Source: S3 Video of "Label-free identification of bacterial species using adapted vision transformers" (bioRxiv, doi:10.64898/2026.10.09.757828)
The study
The authors grow bacteria in narrow microfluidic traps under flowing medium, film them by phase contrast, and train neural networks to name the species. They also test images filtered to mimic a microscope with a lower numerical aperture (NA).

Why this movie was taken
It is an overview of 60 traps, side by side as vertical strips, grouped by species and isolate (EL numbers). Left: Blood dataset, clinical isolates of E. coli (three) and K. pneumoniae (two) recovered from spiked donor blood and grown 60 min in the device before imaging. Right: Clear medium dataset, one clinical isolate each of E. coli, K. pneumoniae, E. faecalis, S. aureus and E. cloacae, at 30 °C. Grey level is phase contrast; there is no stain. Images were taken at NA 1.45, then Fourier-filtered to a simulated NA of 0.30, which removes fine detail. Blood: one frame per minute, 0 to 54 min, last frame then held. Clear medium: every 2 min, 0 to 118 min. No scale bar.

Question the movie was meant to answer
What can be seen of the cells and their growth in each species and isolate at this simulated aperture?

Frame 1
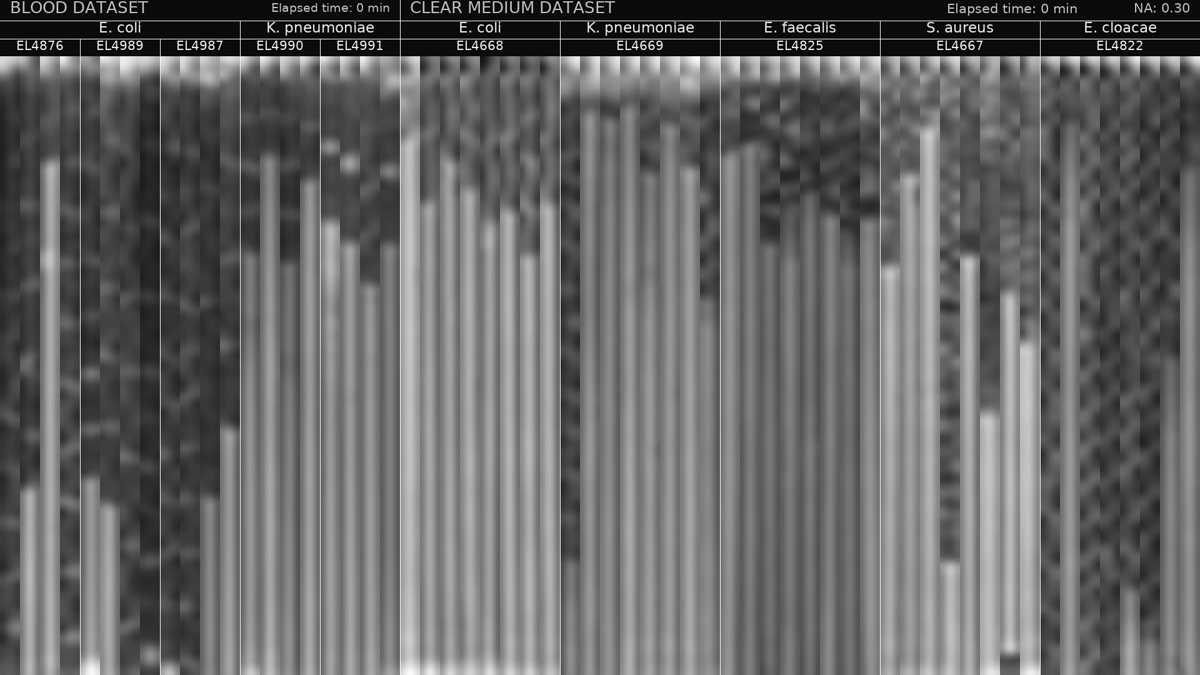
Each strip is one microfluidic trap, in which bacteria grow in confinement while flowing medium supplies nutrients and removes waste. Rod-shaped *E. coli*, *K. pneumoniae* and *E. cloacae* normally elongate and divide across their length; the cocci divide differently, *E. faecalis* into pairs and short chains and *S. aureus* in successive planes into clusters. Since a trap allows expansion mainly along its axis, growth should lengthen the packed column toward the empty end, probably the open one. The movie probes whether that growth, and each species' packing, survive the loss of optical detail.

At time zero the cells lie as dark, mottled columns from the upper end, while the smooth, paler stretches are most likely empty medium. Occupancy is very uneven. *E. coli* from blood and *E. cloacae* already fill many traps, whereas blood *K. pneumoniae* and most clear-medium *E. coli*, *K. pneumoniae* and *E. faecalis* hold short columns; *S. aureus* varies widely. These differences may reflect loading and, for blood isolates, the preceding 60 min of growth, so one frame cannot rank growth rates. Paler bands in blood *E. coli* probably mark gaps between cells, and *E. cloacae* shows an oblique, staggered texture, but at NA 0.30 individual outlines and septa are mostly unresolved.

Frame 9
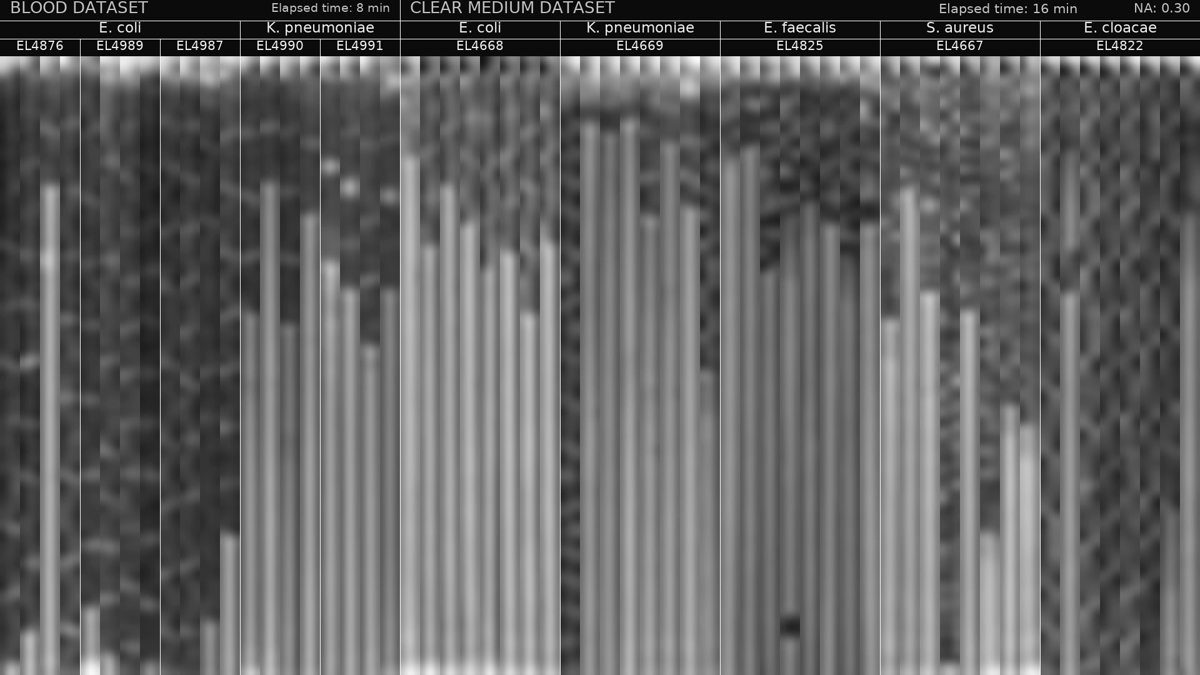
The rods are growing along the whole length of their columns, and the combined elongation pushes each free front toward the empty end. Longer columns advance farther in the same time, as expected if cells throughout the trap keep growing rather than only those at one end. In blood, *E. coli* and *K. pneumoniae* EL4990 columns lengthen by roughly 30–35% in 8 min, a doubling time near 20 min, and all four EL4991 columns by slightly less, 27–29%. In clear medium, *E. coli* and most *K. pneumoniae* need 16 min for a gain near 30%, whereas *E. cloacae* gains about 50% where a front can be followed. The slower clear-medium growth may reflect 30 °C, but isolate and growth history also differ. The oblique *E. cloacae* pattern stretches along the trap, so its cells are probably lengthening.

*E. faecalis* advances least. New cells also arrive: an *S. aureus* group appears at the lower end and joins its column within about 4 min, and an *E. cloacae* body lodges beyond a pale stretch. Medium flowing past the stop (PMC12416834) probably carries them in, as it may the dark body, a loose cell or pair, now entering an *E. faecalis* trap.

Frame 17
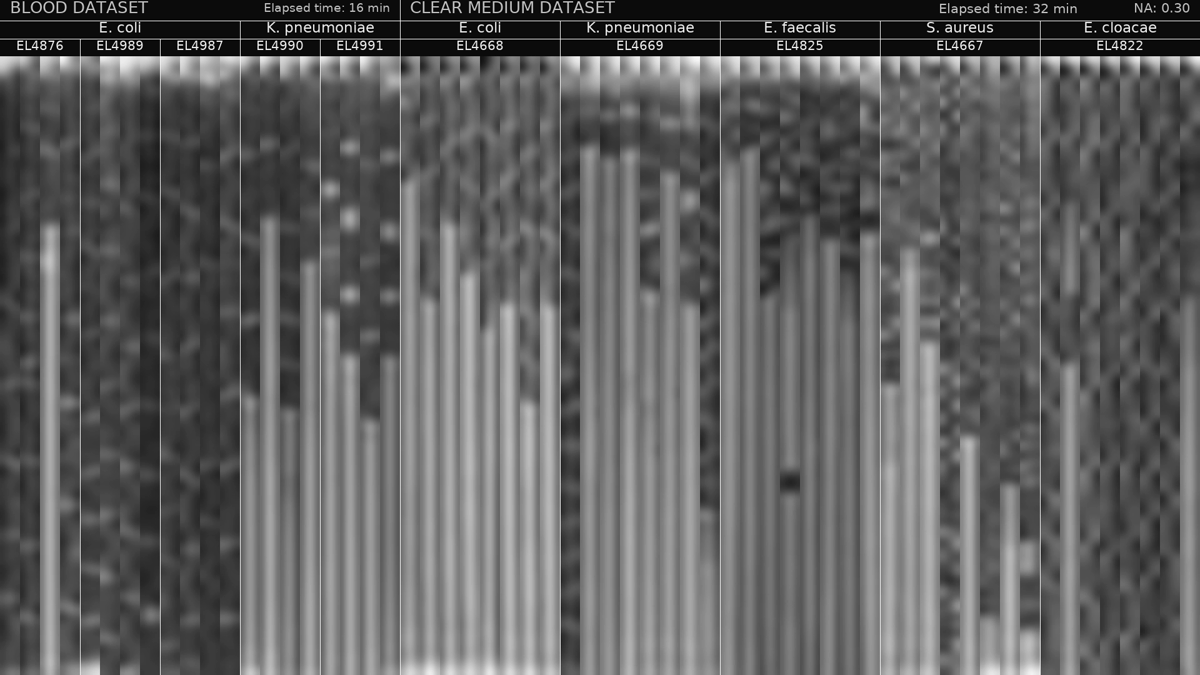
The blood rods repeat the same fractional gain, so their columns are growing exponentially rather than by a fixed length per minute. *E. coli* and *K. pneumoniae* EL4990 again add about a third in 8 min, EL4991 slightly less. Over 16 min, clear-medium *E. coli* adds about a third, *E. cloacae* about 60%, and *K. pneumoniae* now about half, outpacing *E. coli*. *K. pneumoniae* and *E. cloacae* have therefore sped up, and since long *K. pneumoniae* columns do so too, the cause is probably adaptation rather than column length. The oblique *E. cloacae* repeat keeps lengthening to about twice its starting value, so these cells seem to elongate faster than they divide, as bacteria do after a nutrient upshift (PMC10163005). Pale gaps in blood EL4991 move down with the column. One short clear-medium *K. pneumoniae* column drifts off its stop and opens internal gaps, which exaggerates its advance.

*E. faecalis* columns gain roughly 10% or less. The loose body moves the other way, toward its column; this species is generally non-motile, so flow through the trap probably carries it. Some *S. aureus* fronts advance in bursts, and one trap suddenly gains a cluster beyond a pale gap. Arriving or sliding cells explain this better than division.

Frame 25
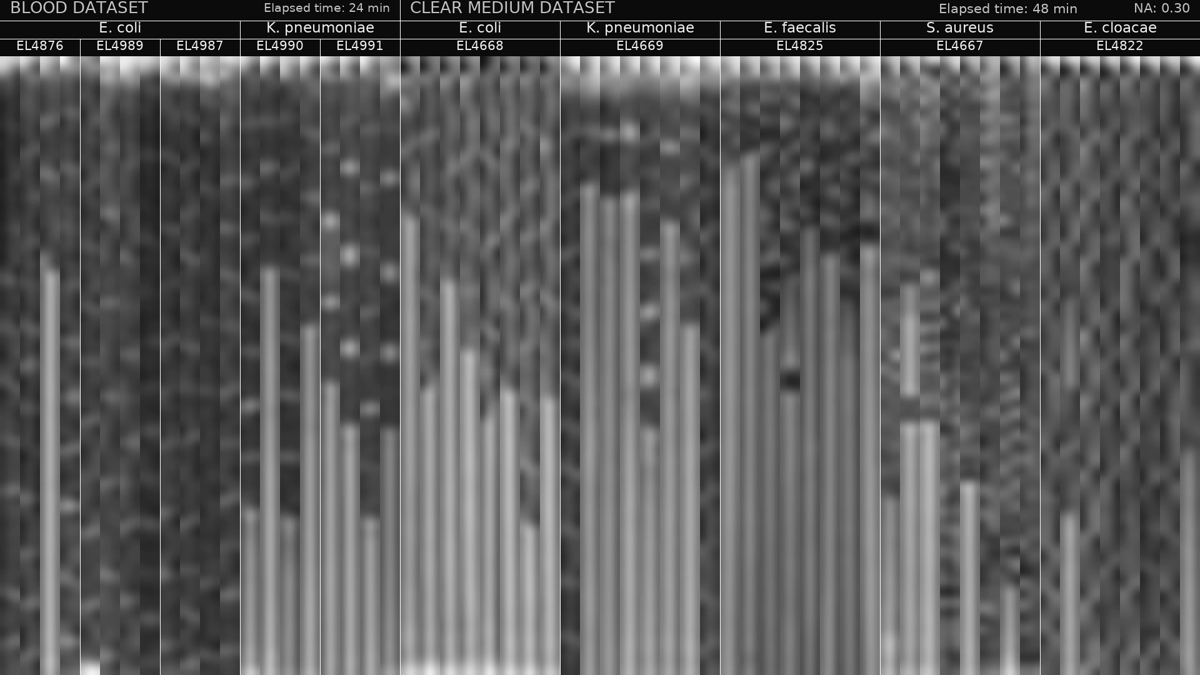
The rods sustain exponential growth, with no sign yet that crowding or nutrient supply is slowing them. Over 8 min, blood *K. pneumoniae* EL4990 columns lengthen by about a third and EL4991 by a quarter to 30%, the same order as in the two earlier intervals. Over 16 min, clear-medium *E. coli* now gains 33–40%, most *K. pneumoniae* about 50% and *E. cloacae* nearly 70%, so all three are still speeding up, probably as they adapt to fresh medium. Two *K. pneumoniae* traps deviate. One front runs ahead by over 60% as pale gaps spread near its end. In the other, the column that had drifted off its stop slides back at about 38 min; its front retreats and its internal gaps shrink, so the small net advance hides continued growth.

*E. faecalis* columns mostly gain 10% or less, one up to about 16%. The loose body stops before reaching the cells, at the edge of a slightly darker, apparently cell-free stretch ahead of the column; cell-derived material there may hold it off. *S. aureus* fronts advance unevenly, and a small cluster appears beyond a long gap in one trap, too abruptly for division and so probably newly arrived. Fine crossbands in some columns suggest stacked cocci, though single cells remain unresolved.

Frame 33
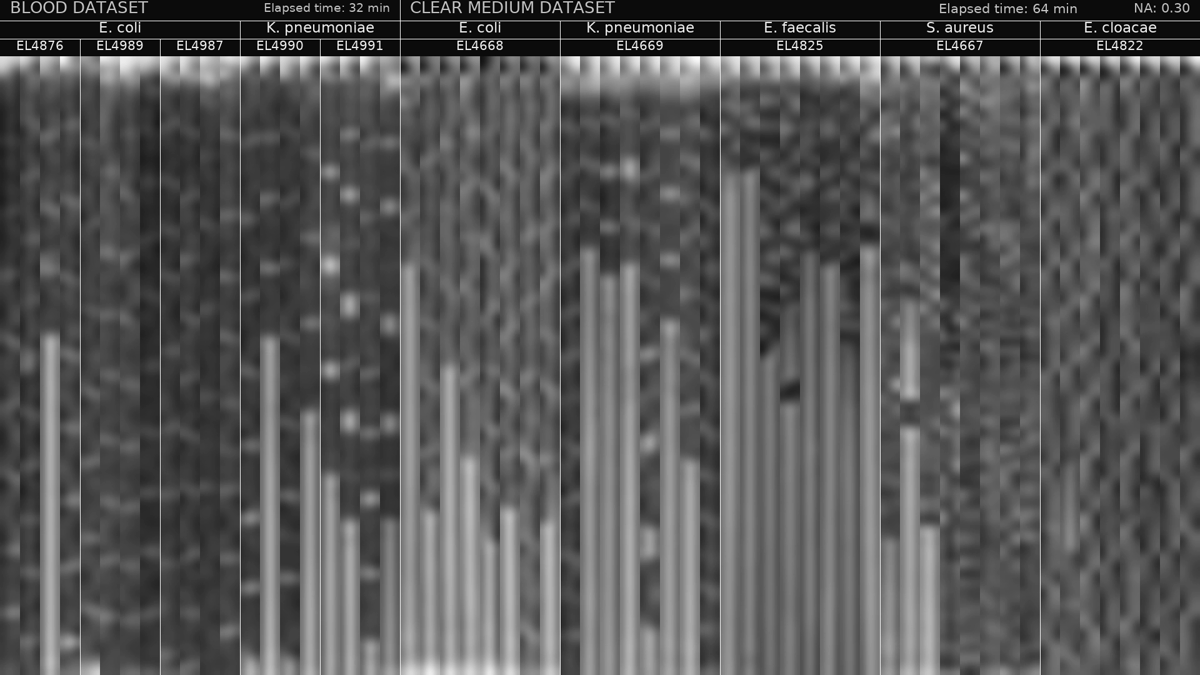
The rods are growing at one rate along the whole column, and the pale gaps now show this directly. In blood *K. pneumoniae* EL4991, each gap moves outward by about 25–30% of its distance from the stop, matching the gain at the front, so cells deep in the trap grow as fast as those near the exit. All four EL4991 traps again lag the EL4990 traps (31–35%), which makes a modest isolate difference more likely. Blood *E. coli* also gains about 30%.

In clear medium, *E. coli* holds near 38% per 16 min, while *K. pneumoniae* rises to about 60% in most traps. All *E. cloacae* columns now reach the lower end, and their texture still flows outward by about 70%, so continued growth should push cells out.

*E. faecalis* fronts mostly gain 10% or less, and its loose body shifts slightly outward. Two more *S. aureus* traps fill, one with a final jump that suggests sliding. In a long-full *S. aureus* trap, the cells nearest the stop have become much darker than their neighbours and keep darkening. Cocci there are probably packing more densely or overlapping instead of moving out, so growth in this species need not appear at the front.

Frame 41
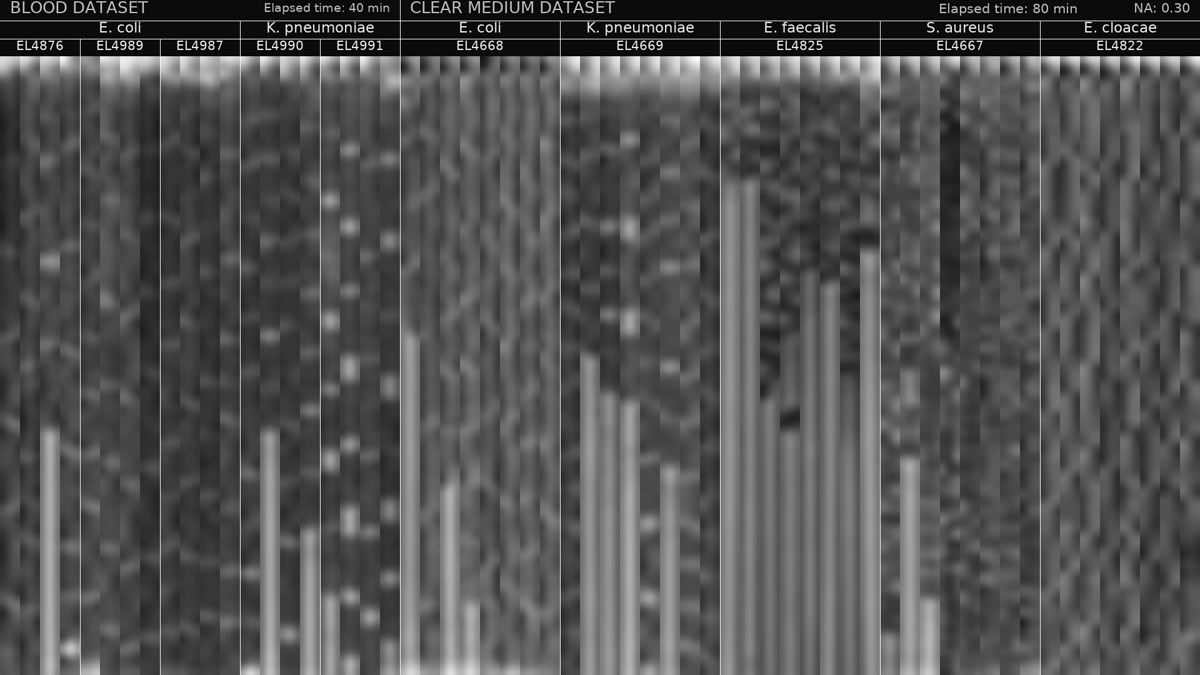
The blood *K. pneumoniae* appear to be dividing as well as elongating. In one EL4991 trap, new pale gaps open roughly midway between older ones while those move outward by 25–27% of their distance from the stop. This fits midcell constriction of cells, or side-by-side groups dividing nearly in step, with gaps where rounded poles meet; the septa themselves stay unresolved. EL4991 columns lengthen by 25–30% against about 34% for EL4990, so the lag seen since the start persists.

In clear medium, *E. coli* gains 34–41% in 16 min, a doubling time near 34–36 min, and most columns now reach the lower end. *K. pneumoniae* gains about 60% (near 23 min), with one gap-rich trap nearer 70%, partly from looser packing.

*E. faecalis* still gains mostly about 10%. Its loose body now moves outward about as far as the column front, so growth may be displacing it. In one *S. aureus* trap, the column jumps across most of the gap to the separate cluster, which had sat still and only then begins to move out. This suggests stick-slip: growth builds pressure against wall friction until cells slide. The densely packed *S. aureus* trap darkens further near its stop.

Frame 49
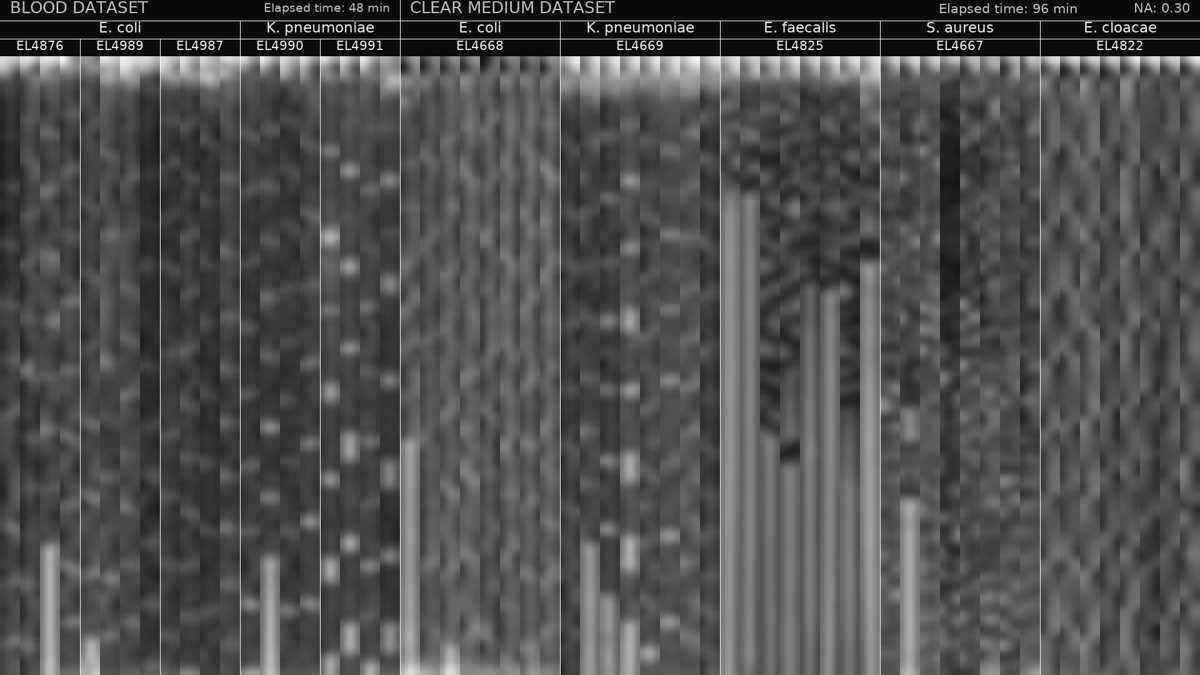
The rods are filling their traps, so growth increasingly shows as outward transport rather than a longer column. No free EL4991 front remains, but its gaps still move out 23–29% in 8 min, while a gap in EL4990 and the front below it both gain about 33%. Like-for-like gaps now support the isolate difference, with doubling times near 23 and 19–20 min. In one blood *E. coli* EL4989 trap, the exit end empties at about 47 min, probably because terminal cells slipped out, and then begins to refill.

In clear medium, *E. coli* gains about 40% in 16 min and *K. pneumoniae* fronts 60–67%. In the gap-rich *K. pneumoniae* trap, the end cells lurch ahead and leave a new gap, while older gaps gain nearer 60%, so its front overstates growth. Another column advances smoothly, consistent with real growth.

*E. faecalis* still gains 3–13%. Its loose body again keeps pace with the column, and the faintly darker stretch between them moves along too; it shows no cells, so transparent cell-derived material probably transmits the push. Another *S. aureus* trap fills in one jump, probably by sliding.

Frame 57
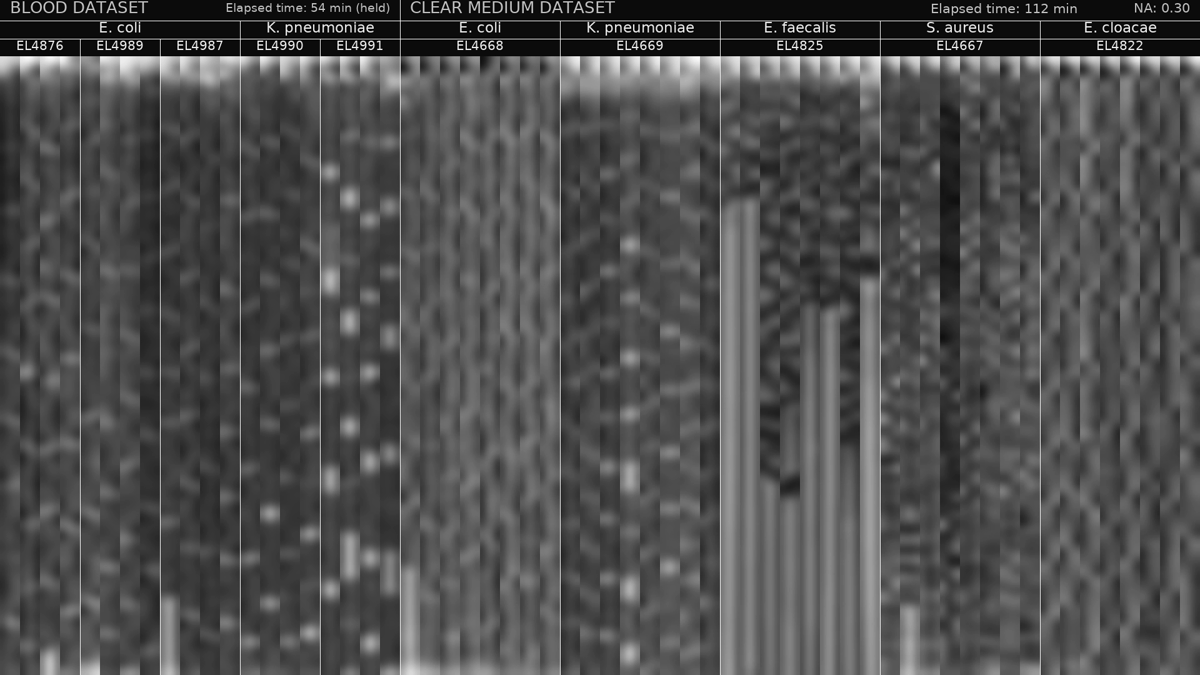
The blood *K. pneumoniae* end with an isolate-wide step. EL4990 gaps move smoothly outward by about 23% in 6 min, still a doubling near 20 min. EL4991 keeps its slower rate until 53 min, then all four of its columns expand together in the last image, three by 9–10% and one by about 5%, against roughly 3% per minute before, while traps of the other isolates keep their usual rate. Separate columns would hardly slip in unison along their whole length, so a longer real interval before that isolate's last image is likelier than sliding. At the same point an EL4987 *E. coli* trap loses its terminal cells. The blood sequence is now held, so its stillness is not growth arrest.

In clear medium, *E. coli* gains about 35% in 16 min, and gaps in the now-full *K. pneumoniae* traps move out by about 60%. *E. faecalis* mostly gains 5–13%, its loose body still keeping pace. In the last unfilled *S. aureus* trap, the detached cluster sits still for some 10 min, then jumps outward as the gap behind it disappears. Cells behind probably pushed it free of wall friction, leaving the crossbanded stretch more loosely packed.

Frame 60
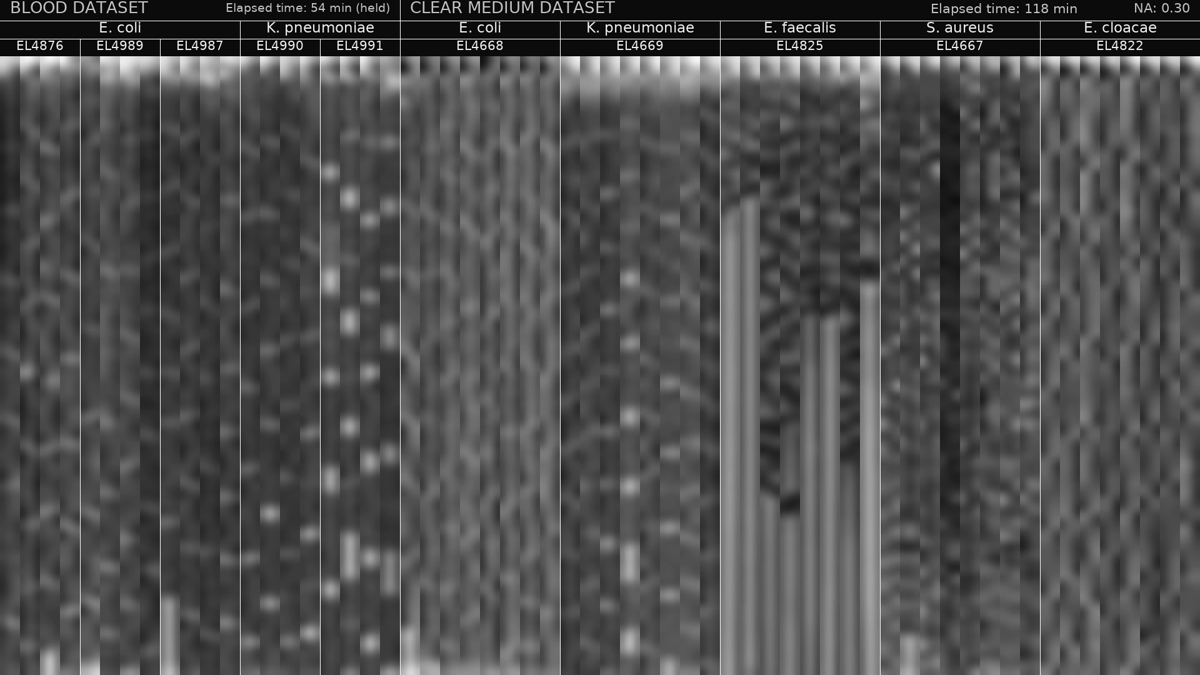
The clear-medium rods are still growing exponentially at the end, so packing has not visibly slowed them. In 6 min the last free *E. coli* front gains about 13% (doubling near 35 min), while *K. pneumoniae* gaps move smoothly outward by about 20% (near 23 min). The full *E. cloacae* traps offer no front, but their oblique texture still streams toward the exit at a doubling near 21–22 min, so they too keep growing and probably shed cells. In the gap-rich *K. pneumoniae* trap, a faint gap midway between two older ones opens and brightens as it moves toward the exit. This again fits midcell division followed by separation of the rounded poles, although loosening near the exit could help.

*E. faecalis* mostly gains 2–6%, with one front almost still, so chain rearrangement probably adds to slow growth. The last *S. aureus* front now creeps about 5% without a jump, closer to what growth alone could produce, and the densely packed *S. aureus* trap ends darkest of all.

At this aperture, growth, transport and species-specific packing survive, but most cell outlines and septa do not. The blood traps remain a held image.

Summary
Each trap turns growth into movement: bacteria held behind a stop elongate and divide, so the column lengthens toward the exit. The rods grew exponentially along the whole column, since internal gaps moved outward by the same fraction as the fronts. Blood *E. coli* and *K. pneumoniae* doubled in about 19–23 min and filled most traps by 48 min. In clear medium at 30 °C all three rods sped up, *E. coli* to about 34–36 min per doubling, *K. pneumoniae* to 23 min and *E. cloacae* to 20–22 min; *E. cloacae* reached the end of every trap by 64 min. Full traps probably expelled surplus cells, and in two blood *E. coli* isolates the exit end emptied (47 and 54 min). *E. faecalis* grew slowest and left its traps unfilled at 118 min. *S. aureus* advanced partly in jumps, from arriving cells and probably stick-slip sliding, and one of its traps darkened strongly as cocci packed more densely. Neither crowding nor nutrient supply visibly slowed the rods. The blood image is held after 54 min, and EL4991's last step probably spans a longer real interval.

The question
Partly. At simulated NA 0.30, column growth, gaps, transport and coarse packing remain visible: pale crossbands or gaps in *E. coli* and *K. pneumoniae*, oblique staggering in *E. cloacae* (0–118 min, coarser after about 16 min), fine crossbands in *S. aureus*, and irregular mottling in *E. faecalis*. Growth is clearest at blood 0–48 min and clear-medium 0–118 min, and expansion can be followed even in full traps from the moving texture. Most single-cell outlines and septa are lost, so division is only inferred from new gaps midway between older ones. *E. coli* and *K. pneumoniae* look alike in many full traps. With one clear-medium isolate per species, differences between species cannot be separated from differences between isolates, and the movie does not test whether a network can name them.

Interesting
1. *K. pneumoniae* EL4991 lengthened more slowly than EL4990 throughout (doubling near 23 against 19–20 min), with group medians lower in every interval, and its gaps were more prominent. This could reflect isolate physiology, or different recovery from blood. Fairly sure of the rate, unsure of the cause. Test: regrow both without blood in randomised traps, measuring single-cell elongation at full NA.

2. All clear-medium rods sped up while the blood rods, already grown for 60 min, held steady. Doubling times fell from about 37 to 23 min in *K. pneumoniae*, long columns included, 41 to 34 min in *E. coli* and 25 to 20 min in *E. cloacae*. The *E. cloacae* texture repeat roughly doubled in the first 32 min, as if cells grew before dividing, which bacteria do after a nutrient upshift (PMC10163005). The cells were probably leaving lag or adapting to the device. Sure of the speed-up, moderately sure of the cause. Test: pre-grow them for 60 min, or follow a ribosomal reporter.

3. *E. faecalis* traps differed strongly: over 118 min three columns grew about 2.4- to 2.6-fold, one doubled and four gained 40–80%. Some cells may be dormant or damaged, or chains may rearrange at different rates. Sure of the spread, unsure of its cause. Test: track single cells at NA 1.45 with a viability dye, and repeat at 37 °C.

